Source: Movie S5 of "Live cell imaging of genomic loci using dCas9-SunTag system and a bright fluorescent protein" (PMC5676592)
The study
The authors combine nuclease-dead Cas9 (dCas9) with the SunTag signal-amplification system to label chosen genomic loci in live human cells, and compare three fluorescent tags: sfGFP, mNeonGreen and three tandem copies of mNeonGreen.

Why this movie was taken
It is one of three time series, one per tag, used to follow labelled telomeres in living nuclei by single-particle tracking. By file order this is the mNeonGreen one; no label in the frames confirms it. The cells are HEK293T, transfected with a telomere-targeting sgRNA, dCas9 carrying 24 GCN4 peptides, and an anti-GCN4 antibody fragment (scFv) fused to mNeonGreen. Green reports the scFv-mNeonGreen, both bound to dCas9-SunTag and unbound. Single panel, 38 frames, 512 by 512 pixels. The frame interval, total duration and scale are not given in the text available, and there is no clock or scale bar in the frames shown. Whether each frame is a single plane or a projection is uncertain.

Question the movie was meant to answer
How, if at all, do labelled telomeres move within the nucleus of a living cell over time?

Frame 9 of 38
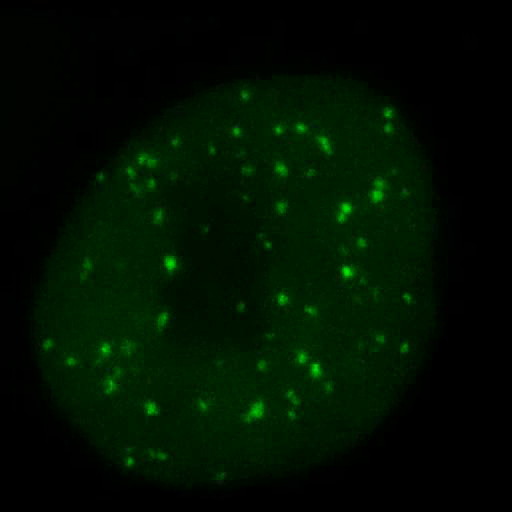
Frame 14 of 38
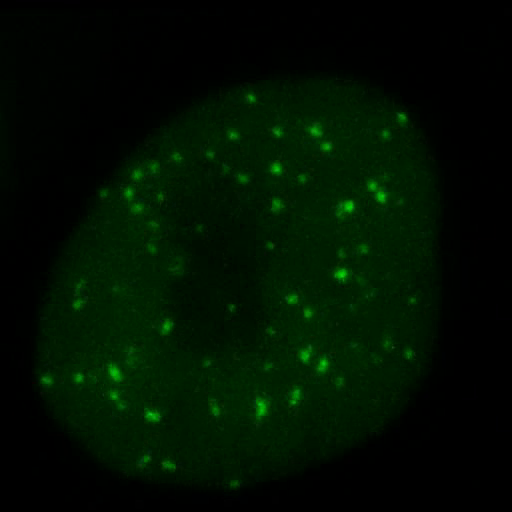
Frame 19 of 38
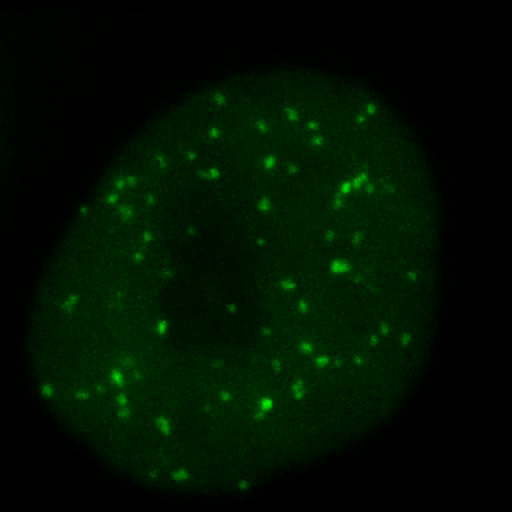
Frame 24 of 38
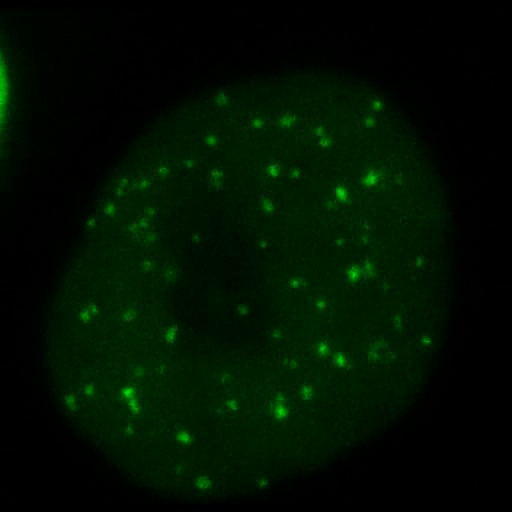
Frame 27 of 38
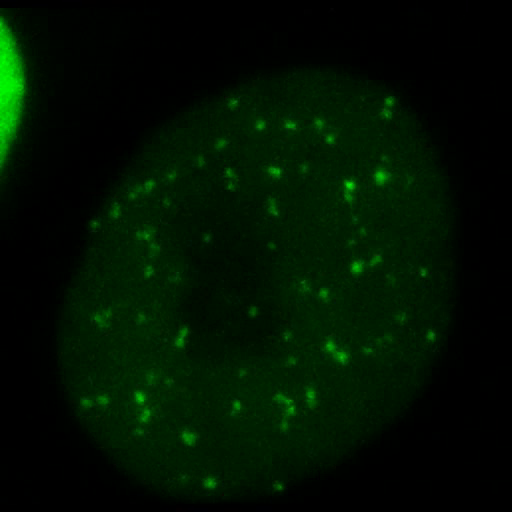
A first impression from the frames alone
Chromatin and edge telomeres turn while the nuclear outline largely keeps its orientation (a tank-tread-like motion). Seen: the top telomere moves left, left-edge ones descend and bottom ones move right along the margin, staying close to the edge, and the presumed nucleolus tilts the same way. The oval outline keeps its upper-right to lower-left lean much longer, then rounds. The earlier notes put the telomere turn at about 20 degrees and the outline turn at about a third of that. Established: LINC-coupled dynein and actomyosin can turn nuclei in other cells. Inference: the surrounding cytoskeleton or neighbouring cells may set the outline while lamina and chromatin turn inside it. Alternatively, chromatin slips beneath the lamina, or a 3D roll mimics this in one plane.

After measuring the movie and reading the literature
Nucleus contents turn further than the outline
In one human cell nucleus the chromosome ends and a dark, nucleolus-like region turned together by about 19 degrees while the small bumps of the outline turned about 11 and its long axis about 6, which is most simply a turning nucleus that also slowly changes shape, although the cause and the behaviour of the envelope were not tested.

What could not be tested comes first: there is no envelope marker, no depth information and no perturbation, so whether the lamina turns with the chromatin, and what drives the turn, is unknown.

The observation stands in this one nucleus. From frame 9 to 38 the telomeres turn about 19 degrees counter-clockwise on screen (95% 17.5-21.2); the 18 spots followed without a break give 19.8. The dark nucleolus-like region turns by a similar amount. The outline's long axis turns about 6 degrees at all three mask thresholds, and a mask turned artificially by 19 degrees is read correctly.

The long axis of a nearly round nucleus is a poor marker of its surface, because slight stretching can swing it. Finer bumps on the contour are better. Comparing the first and last four frames, chromatin turns 17.3, the contour 11.2 and the axis 6.2 degrees. So the contour mostly travels with the contents, but it does lag, by more than the single good match at frame 29 suggests (10.0 against 12.8).

Part of the lag is reshaping. The aspect ratio rises to 1.27 and falls to 1.14, and the telomere field is itself strained. Its affine motion predicts the axis change well at frames 14, 24, 29 and 34, but not at 19 or 38, with very wide intervals. It also over-predicts the turn of the contour at frame 34 (17.5 against 11.0). Finer shape change, or an outline partly set from outside, is needed for the rest.

Slip under the lamina is not shown: telomeres near the edge turn as far as deep ones, and both share one centre, but slip exactly at the interface would look the same. Large rolling is unlikely because area and spot number hold steady; a small tilt is possible.

The other time-lapses split. In S6 the contour does not follow the chromatin, but that nucleus loses 17 percent of its projected area. In S4 the contour turns further than the chromatin. The lag is thus present in 2 of 3 nuclei, one of them ambiguous.

The paper reports confined diffusion and shows three small paths per tag, without mentioning rotation. Rotation of nuclei is known, and rotation with affine deformation is corrected in tracking work. I favour ordinary nuclear rotation with slow reshaping, at about 52 percent; a tank-tread-like outline stays open at about 23. Lamin and pore marks followed in 3D would decide.

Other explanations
1) Tank-tread-like: surroundings partly set the shape while lamina and chromatin circulate (0.23). For: contour lags chromatin by about 6 deg (11.2 against 17.3), and in S6 it does not follow at all. Against: contour features do move with the contents in S5, the shape is not held (1.27 to 1.14), and S4 shows the opposite. It shades into the best explanation; both need internal strain.
2) Chromatin slipping under the lamina (0.07). For: same contour lag. Against: telomeres within 15 px of the edge turn 20.3 deg, with no drag layer. Slip exactly at the interface would look identical, so it is not excluded.
3) Roll or tilt in depth (0.15). For: rounding, no z-data, plane or projection unknown; only 18 spots stayed tracked; of these 4 dimmed and 2 brightened by over 20% while nuclear mean fell about 9%; in S6 chromatin-predicted area (0.78) and outline area (0.83) both shrink. Against in S5: area 126-131 thousand px, spot number 69-84, shared centre.
4) Segmentation or display artefact (0.03). Against: three thresholds and the 19 deg control agree. Contour angles jitter by a few degrees. The bright neighbour stays at least 99 px away.

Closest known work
Nearest: PMC6237597 (opened, passages), rotational motion of the nucleus in Caco-2 cells, attributed to actomyosin. Same: an interphase nucleus turns in a human epithelial line. Different: no comparison of the turn of contents with that of the outline in the passages read.
PMC535927 (opened, passages): live nuclei translate, rotate and deform, corrected by rigid and affine registration before particle tracking. Different: treated as nuisance.
PMC4263375 (opened, passages): nuclear rotation in mouse meiotic cells, with microtubules responsible. Different cell type and coupling.
PMC9302598, PMC6532135, PMC10338514 (opened): no match for rotation.
Dynein- and actomyosin-driven turning of fibroblast nuclei is recalled from memory and was not verified.
Left as new: only the measured difference between contents, contour and long axis, in 1 nucleus plus 1 ambiguous one.

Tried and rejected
Per-frame coupling of outline and chromatin steps: correlation 0.52 (S5), 0.34 (S4), -0.03 (S6), dominated by jitter. Mask overlap: rigid turning by the chromatin angle beat no turning in only some frame pairs, and the best rigid angle was 7 deg (frames 9-29) and 11 deg (9-38); affine beat no turning in 8 of 8 pairs but by about 0.0002-0.03. Affine prediction of the long axis: agrees at 4 of 6 frames tested, intervals too wide to decide. My first draft leaned on the good contour match at frame 29; the all-frame test shows that frame is favourable, so I lowered the best explanation. Edge shear layer: none seen, but interface slip would be missed. Push by the neighbour: gap at least 99 px, no contact seen. Tests that cannot be run: lamin or pore marks, z-stacks, motor inhibition. Ten word-based searches found no paper comparing turn of contents and outline; not proof of absence.

